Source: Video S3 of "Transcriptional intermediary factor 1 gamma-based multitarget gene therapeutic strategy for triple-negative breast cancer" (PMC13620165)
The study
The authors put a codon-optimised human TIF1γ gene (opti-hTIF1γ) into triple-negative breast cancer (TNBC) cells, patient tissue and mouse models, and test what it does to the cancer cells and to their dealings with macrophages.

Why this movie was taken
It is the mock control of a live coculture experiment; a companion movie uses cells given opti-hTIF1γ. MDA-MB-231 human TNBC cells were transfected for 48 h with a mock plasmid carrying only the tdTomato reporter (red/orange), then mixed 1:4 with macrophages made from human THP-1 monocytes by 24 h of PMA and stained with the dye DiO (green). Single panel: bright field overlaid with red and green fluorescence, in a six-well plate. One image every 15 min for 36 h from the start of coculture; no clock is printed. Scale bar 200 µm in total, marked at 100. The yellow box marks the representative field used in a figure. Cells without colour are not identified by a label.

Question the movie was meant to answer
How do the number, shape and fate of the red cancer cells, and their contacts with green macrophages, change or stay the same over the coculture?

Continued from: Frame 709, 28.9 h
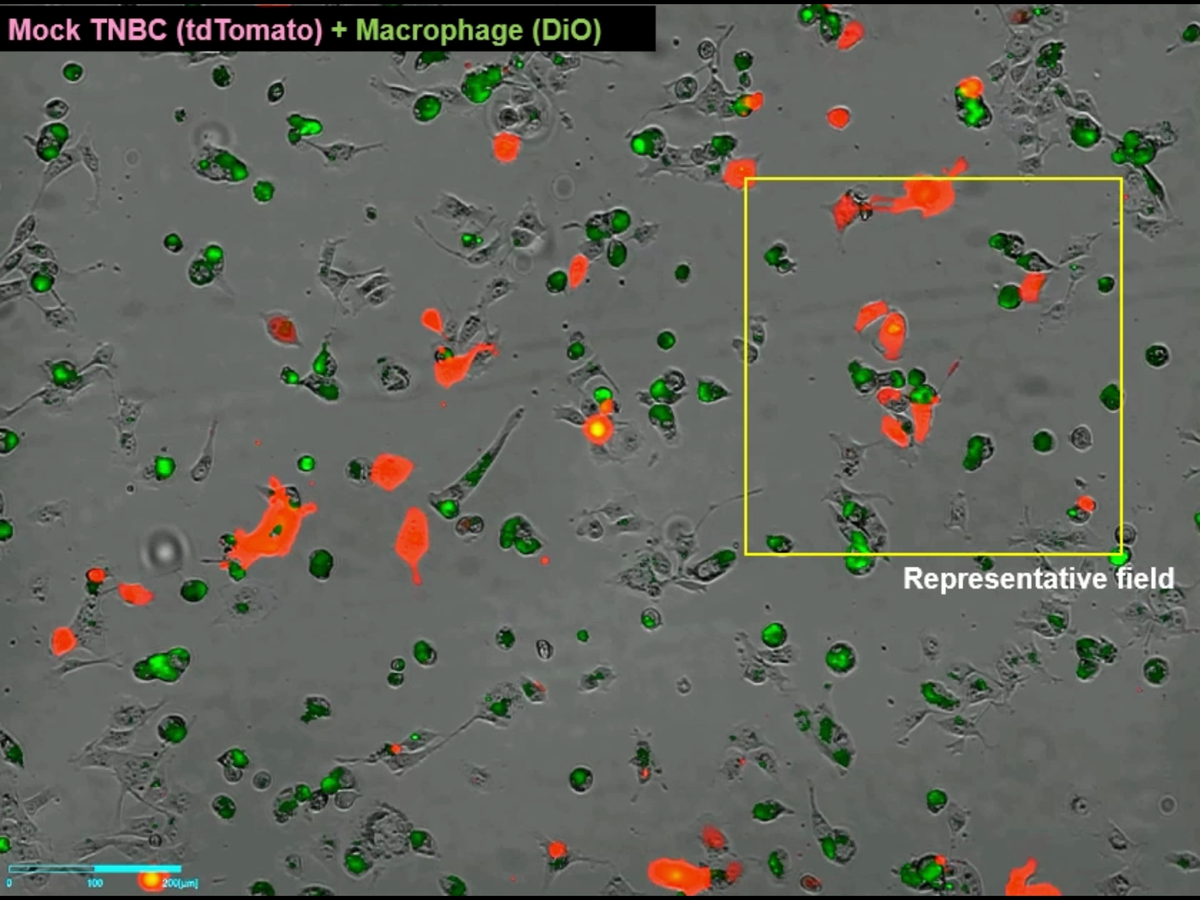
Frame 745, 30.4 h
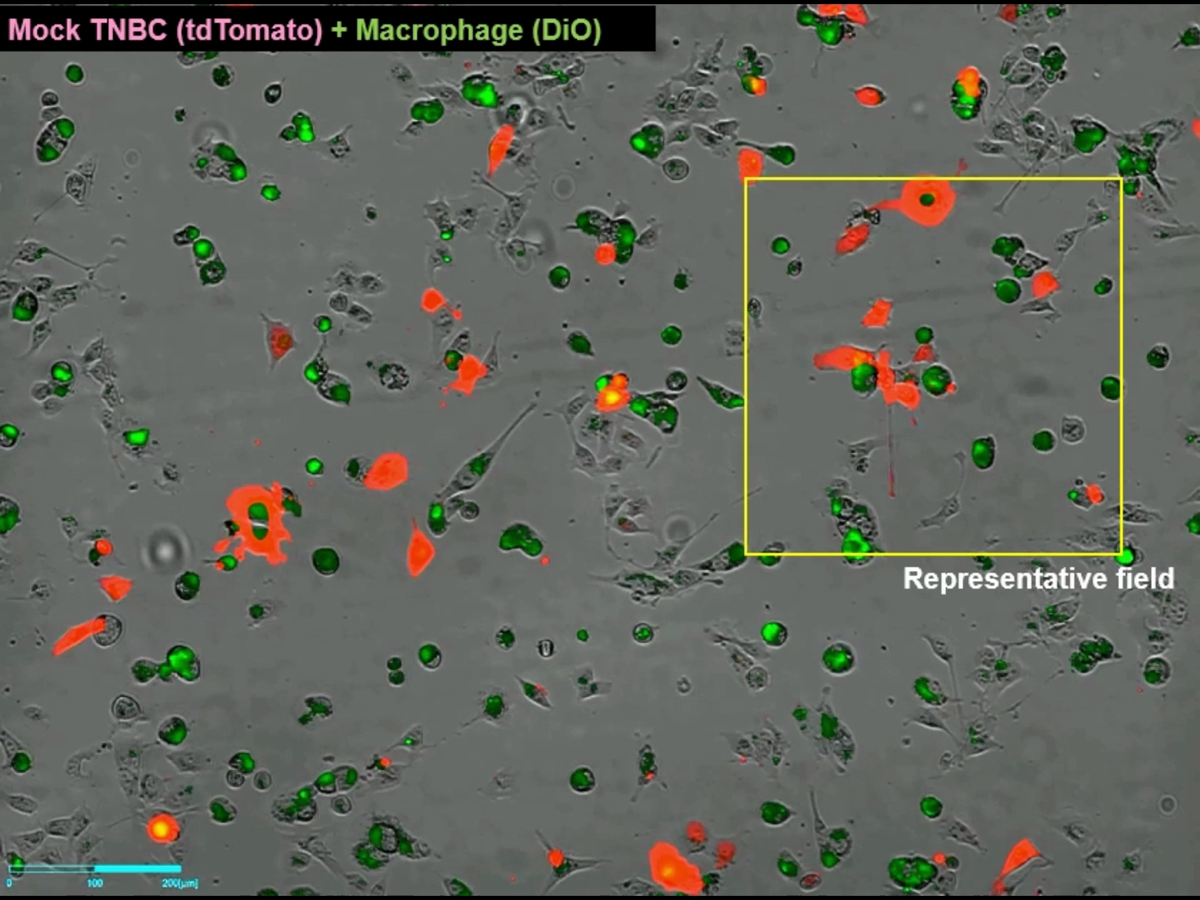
The mock-transfected cancer cells remain strongly motile, and one pays out a long tail. In the representative field, a cell on the macrophage cluster stretches downward from about 29.6 h, then its body draws back up, leaving a thin tdTomato-positive thread roughly 110 µm long that ends in a small bulb. This is probably a tail or retraction fibre held by a distal adhesion. A neighbour leaves its partner above and elongates across the cluster by 30.1 h.

At the field's upper edge, the strands between the paired cells break by 29.4 h. The larger cell spreads, and a DiO-like centre opens in it with no macrophage arriving, as in the other broad cells.

Two cancer cells are less free. The tapered cell that left its macrophage near 25 h reaches another cluster at about 29.1 h and contracts against it. Near the top, the reduced bright-cored cell is down to roughly 280 µm² and mostly overlaps its macrophage by 30.4 h, which favours slow engulfment. Below the brightest cell, the dim daughters crawl as spread cells, with tdTomato only faintly visible.

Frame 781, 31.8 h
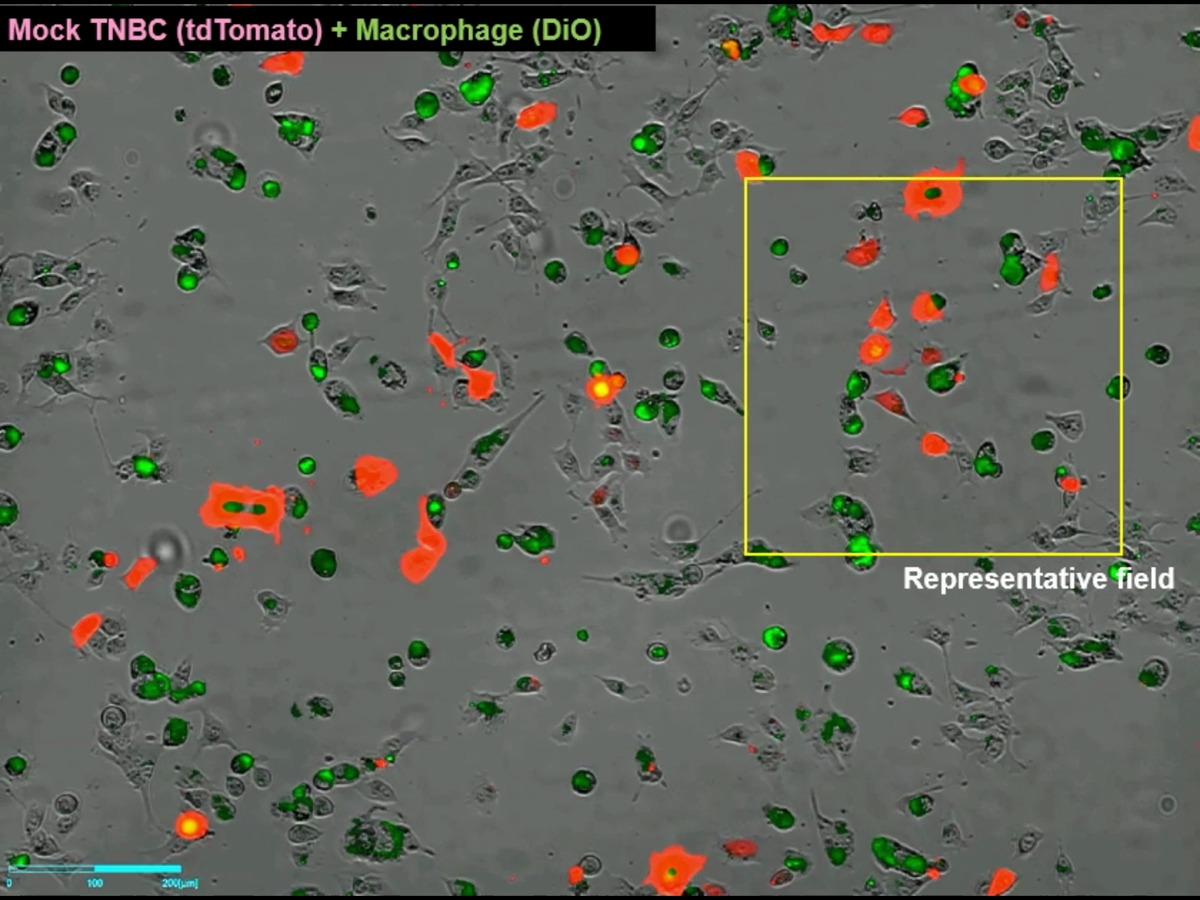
The mock-transfected cancer cells disperse in one place, divide in another, and are held by macrophages in two more. In the central group's lower cell, rounding at 30.6–30.9 h is followed by two lobes at 31.1 h and re-spreading onto a macrophage with a border line across it, so it has probably divided.

The tapered cell is a sphere from 30.6 h, its visible area down from about 850 µm² near 24 h to 500 µm². It lies over a macrophage at 31.8 h and moves with it. Rounding onto the macrophage or early engulfment would fit. Near the top, the bright-cored cell, now about 250 µm², lies within its macrophage's outline.

In the representative field, the tail is gone by 30.6 h, probably after its distal adhesion released. Two cells stretch away from the cluster as one outline by 31.3 h and part into a dim elongated cell and a bright rounded one by 31.8 h. The polygonal pair turns by roughly 90°, its border turning too, and sheds a tdTomato-positive strip beside a macrophage. Below the brightest cell, dim tdTomato is again visible in spread, crawling cells, as expected of surviving daughters.

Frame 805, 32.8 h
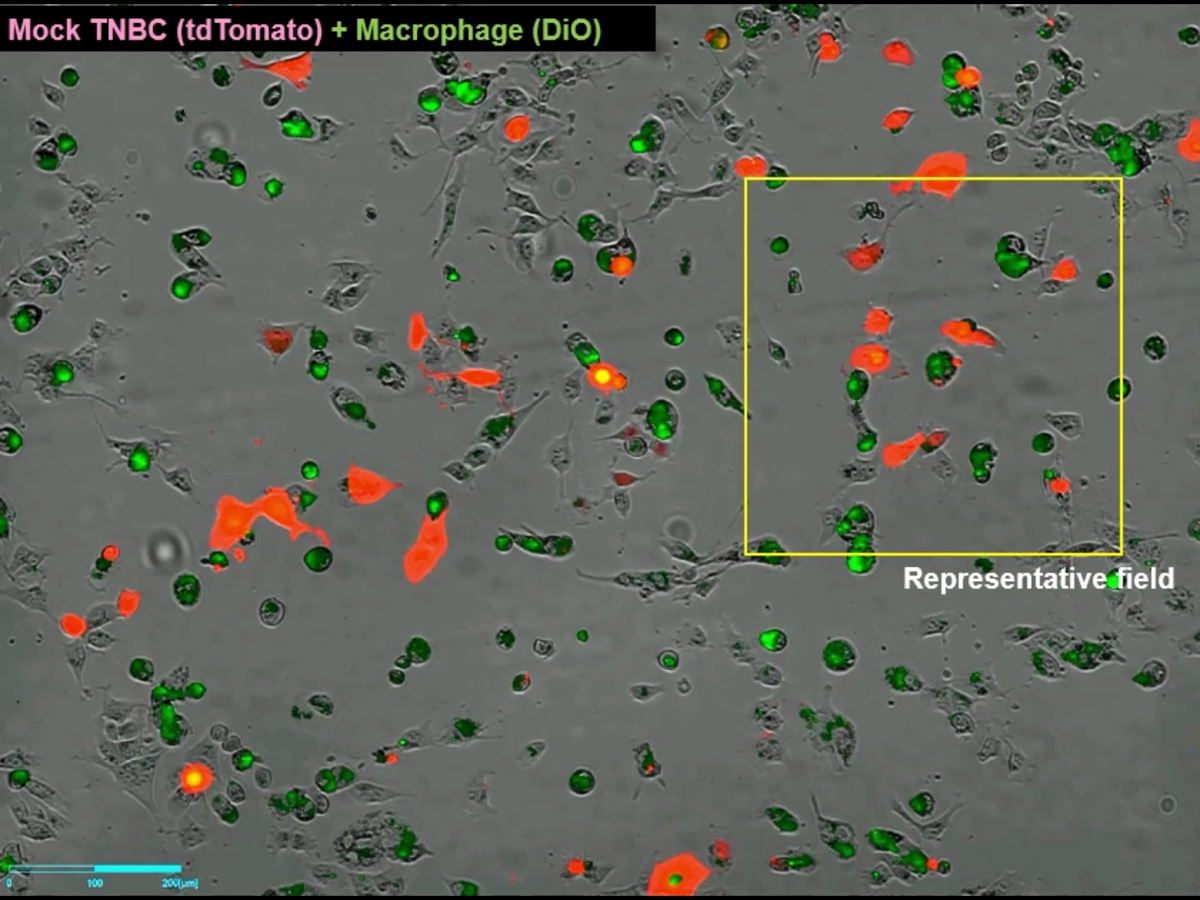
The mock-transfected cancer cells remain contractile and mobile, but one is now inside a macrophage and fading. Near the top, the remnant of the bright-cored cell fills a round macrophage outline at 32.3 h and its tdTomato dims by 32.8 h, with only a small strong piece at the rim. After seven hours of attachment and shrinkage, engulfment with quenching or digestion fits best. The tapered cell's sphere also lies within a macrophage's outline from 32.1 h, but stays bright.

The polygonal outline narrows at its waist by 32.2 h and becomes two broad lobes joined by a bridge at 32.8 h. It did not round, so the daughters from the division near 16 h are crawling apart. The DiO-like centre disappears as each lobe becomes narrow.

In the central group, the upper pair separates around a macrophage; the lower cell stretches sideways, leaving tdTomato-positive threads and fragments that are probably retraction fibres. In the representative field, the dim elongated cell meets the bright cell below. At the field's upper corner, a round cell beside a macrophage turns two-lobed only at 32.8 h: early division or blebbing. Below the brightest cell, dim tdTomato follows the outlines of moving, angular cancer cells.

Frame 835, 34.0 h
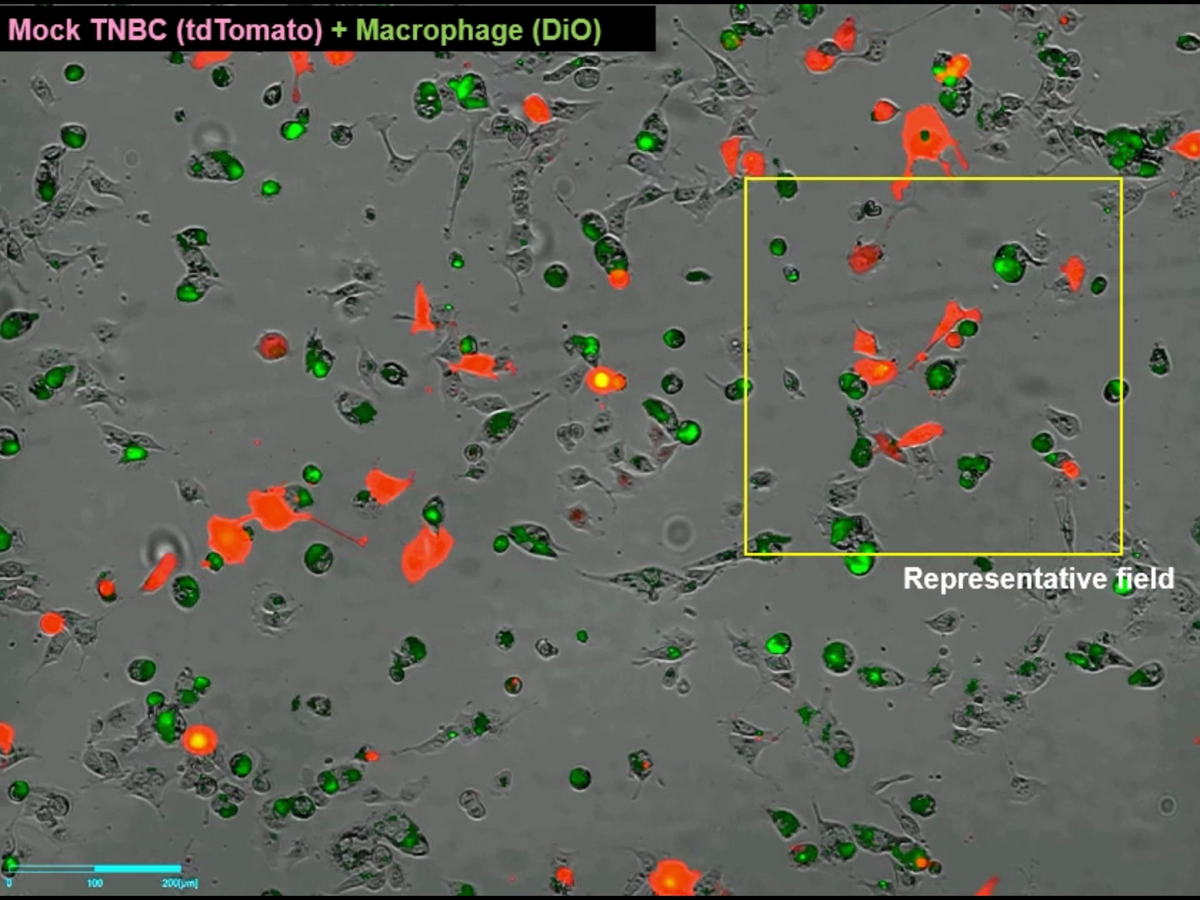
The mock-transfected cancer cells go on dividing while one disappears inside a macrophage. Near the top, the engulfed bright-cored cell loses its strong tdTomato by 33.8 h, leaving a faint trace in a round, DiO-bright macrophage, as digestion would. The tapered cell's sphere instead shifts to its macrophage's edge from 33.3 h, still bright, so its enclosure was incomplete or only overlap.

At the representative field's upper corner, the two-lobed cell opens into a V by 33.4 h and becomes two neighbouring, equally bright cells by 34.0 h, one angular. Re-spreading after rounding favours division over blebbing. Near the brightest cell, an unlabelled round cell shows a dark central plate at 33.6–33.8 h and is two cells at 34.0 h, a probable mitosis in an untransfected or very dim cancer cell.

The polygonal cell's daughters draw apart until they barely touch, one dragging a thin tdTomato-positive thread, probably a retraction fibre. Above the field, the large cell shows its DiO-like centre again as it spreads, with no macrophage moving. Inside, a cell on the macrophage cluster extends a process by 33.4 h and retracts it by 33.8 h; another stretches past a macrophage.

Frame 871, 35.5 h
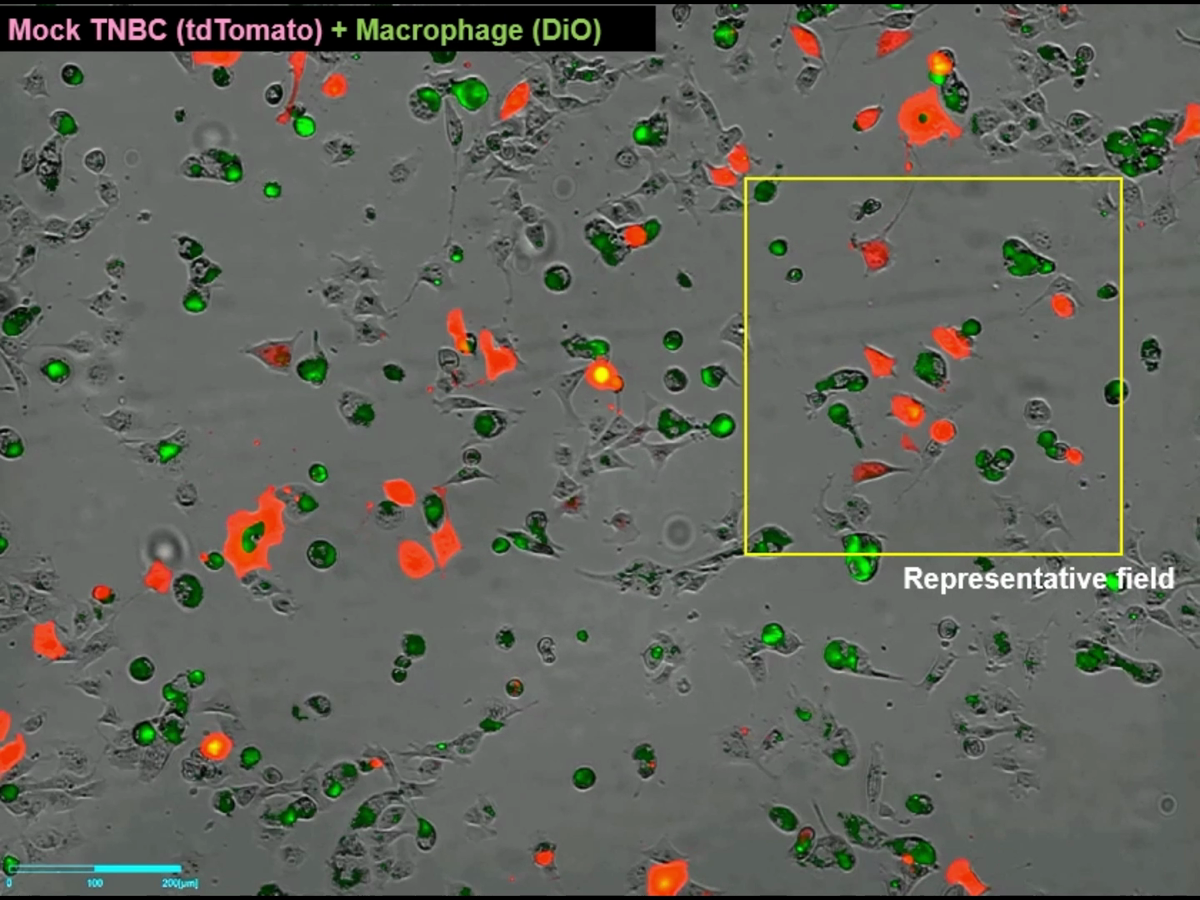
The mock-transfected cancer cells remain mostly viable and motile near the end of the coculture, although one has been lost into a macrophage. Near the top, that macrophage keeps only a trace of tdTomato by 35.0 h and its DiO signal looks brighter. The tapered cell's sphere slips back between clustered macrophages, undimmed, about five hours after it rounded there.

The polygonal cell's daughters touch again by about 34.5 h and merge into one outline by 35.3 h, when the DiO-like centre reappears in the broadened shape. In the central group, the cell that rounded near 31 h is now two: its border widens, one half stretches along a macrophage by 34.8 h and the halves part by 35.0–35.5 h, completing that division. A neighbour there rounds by 35.5 h.

In the representative field, the lower bright-dim pair separates: the bright cell rounds by 34.5 h and stays round, perhaps entering mitosis, while the dim one elongates. Another cell leaves the macrophage cluster, still bright, as one macrophage there polarises with a trailing tail. Outside the field, a dim round cell spreads into a spindle, which argues against dying.

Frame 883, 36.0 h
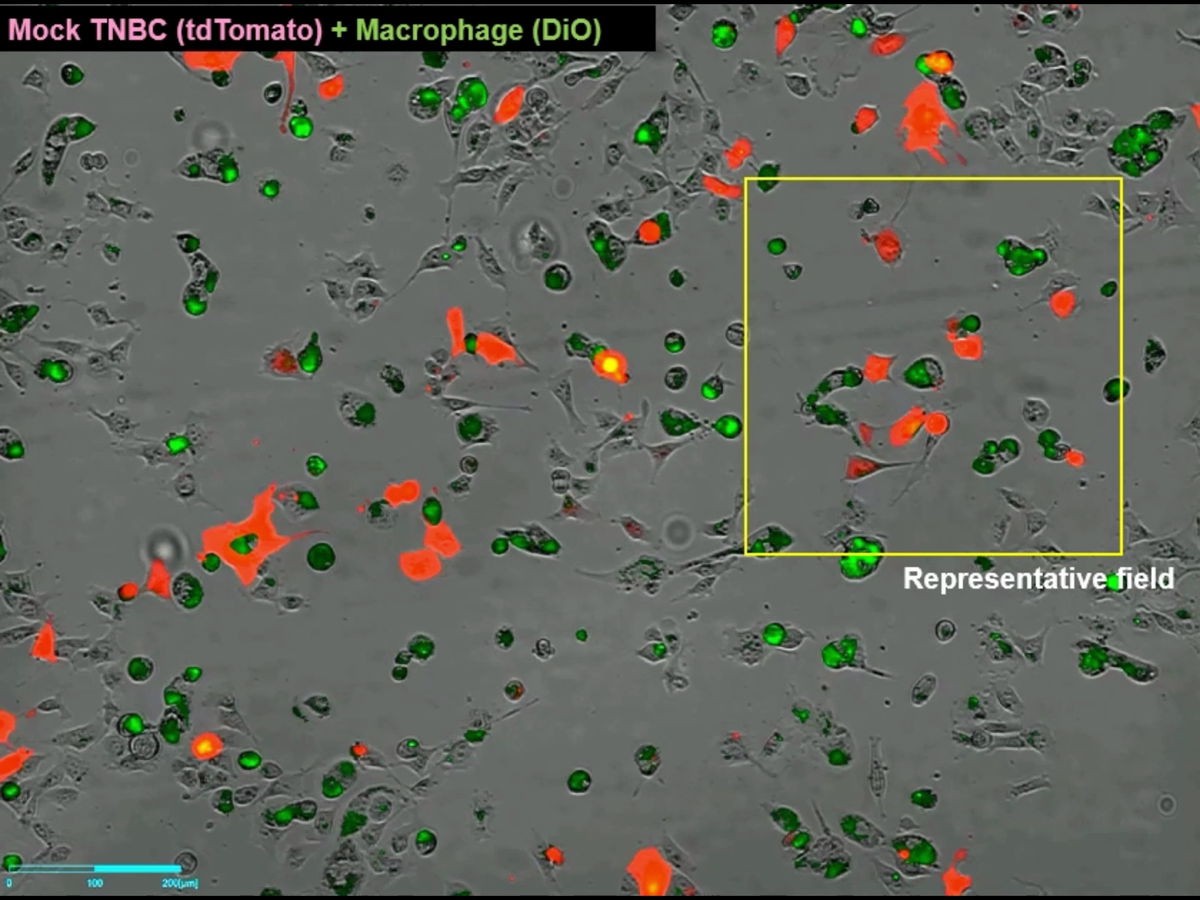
The mock-transfected cancer cells end the coculture still adherent, motile and dividing, despite repeated macrophage contact. In the central group, a cell that has rounded is two-lobed at 36.0 h, as in cleavage. Near the brightest cell, an unlabelled round cell shows two dark bands at 36.0 h, as in chromosome separation, so unlabelled cancer cells are probably still dividing too. The polygonal pair pushes out pointed arms from about 35.8 h and spreads into a star.

At the representative field's upper corner, the two probable daughters move apart and take different shapes by 35.8 h, adding support for division. Inside the field, the bright round cell stays undivided beside a stretching neighbour, so mitotic entry remains unproven, and the tailed macrophage joins those above it. The sphere between clustered macrophages is still undimmed. The macrophage that engulfed the bright-cored cell is now strongly DiO-positive with no tdTomato left. A dim spindle-shaped cell beside another macrophage compacts, with no sign of breakup.

Overall, this control shows persistence, repeated division and mostly non-destructive contact, with one bright cell engulfed and one small dead cell cleared.

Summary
MDA-MB-231 cancer cells carrying only the tdTomato reporter share a dish with DiO-stained THP-1 macrophages, and most survive and divide. At 0 h both populations are sparse and many cells are round. By 2 h many cancer cells have spread and are crawling, and they keep protruding, retracting and switching direction until 36 h. Rounding, cleavage and re-spreading is seen repeatedly: at 5.4–6.4 h, 11.5–12.5 h, 13.2–13.5 h (a dim cell), 14.7–16.2 h (the polygonal cell), 18.4–20.6 h (two cells on macrophages in the representative field), 27.2–27.7 h, 30.6–31.1 h and 32.8–34.0 h.

Many macrophages stay round, but others spread, polarise or cluster; the round share of DiO-positive objects falls from about 80% to 58%. Cancer cells reach them, curve around them and often leave still bright, as at 23.3 h. Two losses are clear. A small body shrinks at 8.3–9.3 h and its remnant is taken into the adjacent macrophage at 13.7–14.4 h. A bright-cored cell near the top loses half its area at 25.2–25.5 h, lies within a macrophage by about 32 h, and its tdTomato is essentially gone by 34 h.

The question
The movie answers partly. Separate tdTomato-positive outlines across the view rise only slightly, from about 32 to 38 with a peak near 48, but their total area nearly doubles; overlap hides cells. In the representative field they rise from about five to about nine, through both division and immigration. Shapes cycle between round, polygonal and spindle without a lasting shift. Most macrophage contacts are non-destructive, and cells divide while touching macrophages, but at least one bright cell is engulfed and another stays rounded among macrophages from 30.6 h, still bright. Whether the macrophage killed the engulfed cell or took in one already failing is not shown. Fifteen-minute sampling and a single view limit lineage tracing. One control movie cannot show what opti-hTIF1γ changes, nor whether macrophages help these cells.

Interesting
1. A bright cancer cell shrinks against a macrophage from 25.2 h, enters its outline and fades by 34 h. I am fairly sure of engulfment, less sure whether the cell was alive at first contact. Confocal z-stacks with a death dye, a pH-stable reporter and lysosome staining would separate killing from clearance.

2. Unlabelled spread cells cover about three times more area at 36 h than at 0 h. Some divide (14.2 h, 34.0 h), and dim tdTomato cells look unlabelled once they flatten (28.5 h). In other work PMA arrests THP-1 cells (PMC7347797), so untransfected or dim cancer cells probably contribute most, though spreading macrophages that dilute DiO could add. Stable nuclear labels, CD45 staining and EdU would test this.

3. Broad tdTomato-positive cells show a DiO-like centre that grows and shrinks with their width, appears in every cell wider than about 56 µm and in none narrower than about 42 µm, and vanishes when they round. It is probably a display effect, not an enclosed macrophage; I am fairly sure of the pattern, not of its cause. Unprocessed single channels would settle it.

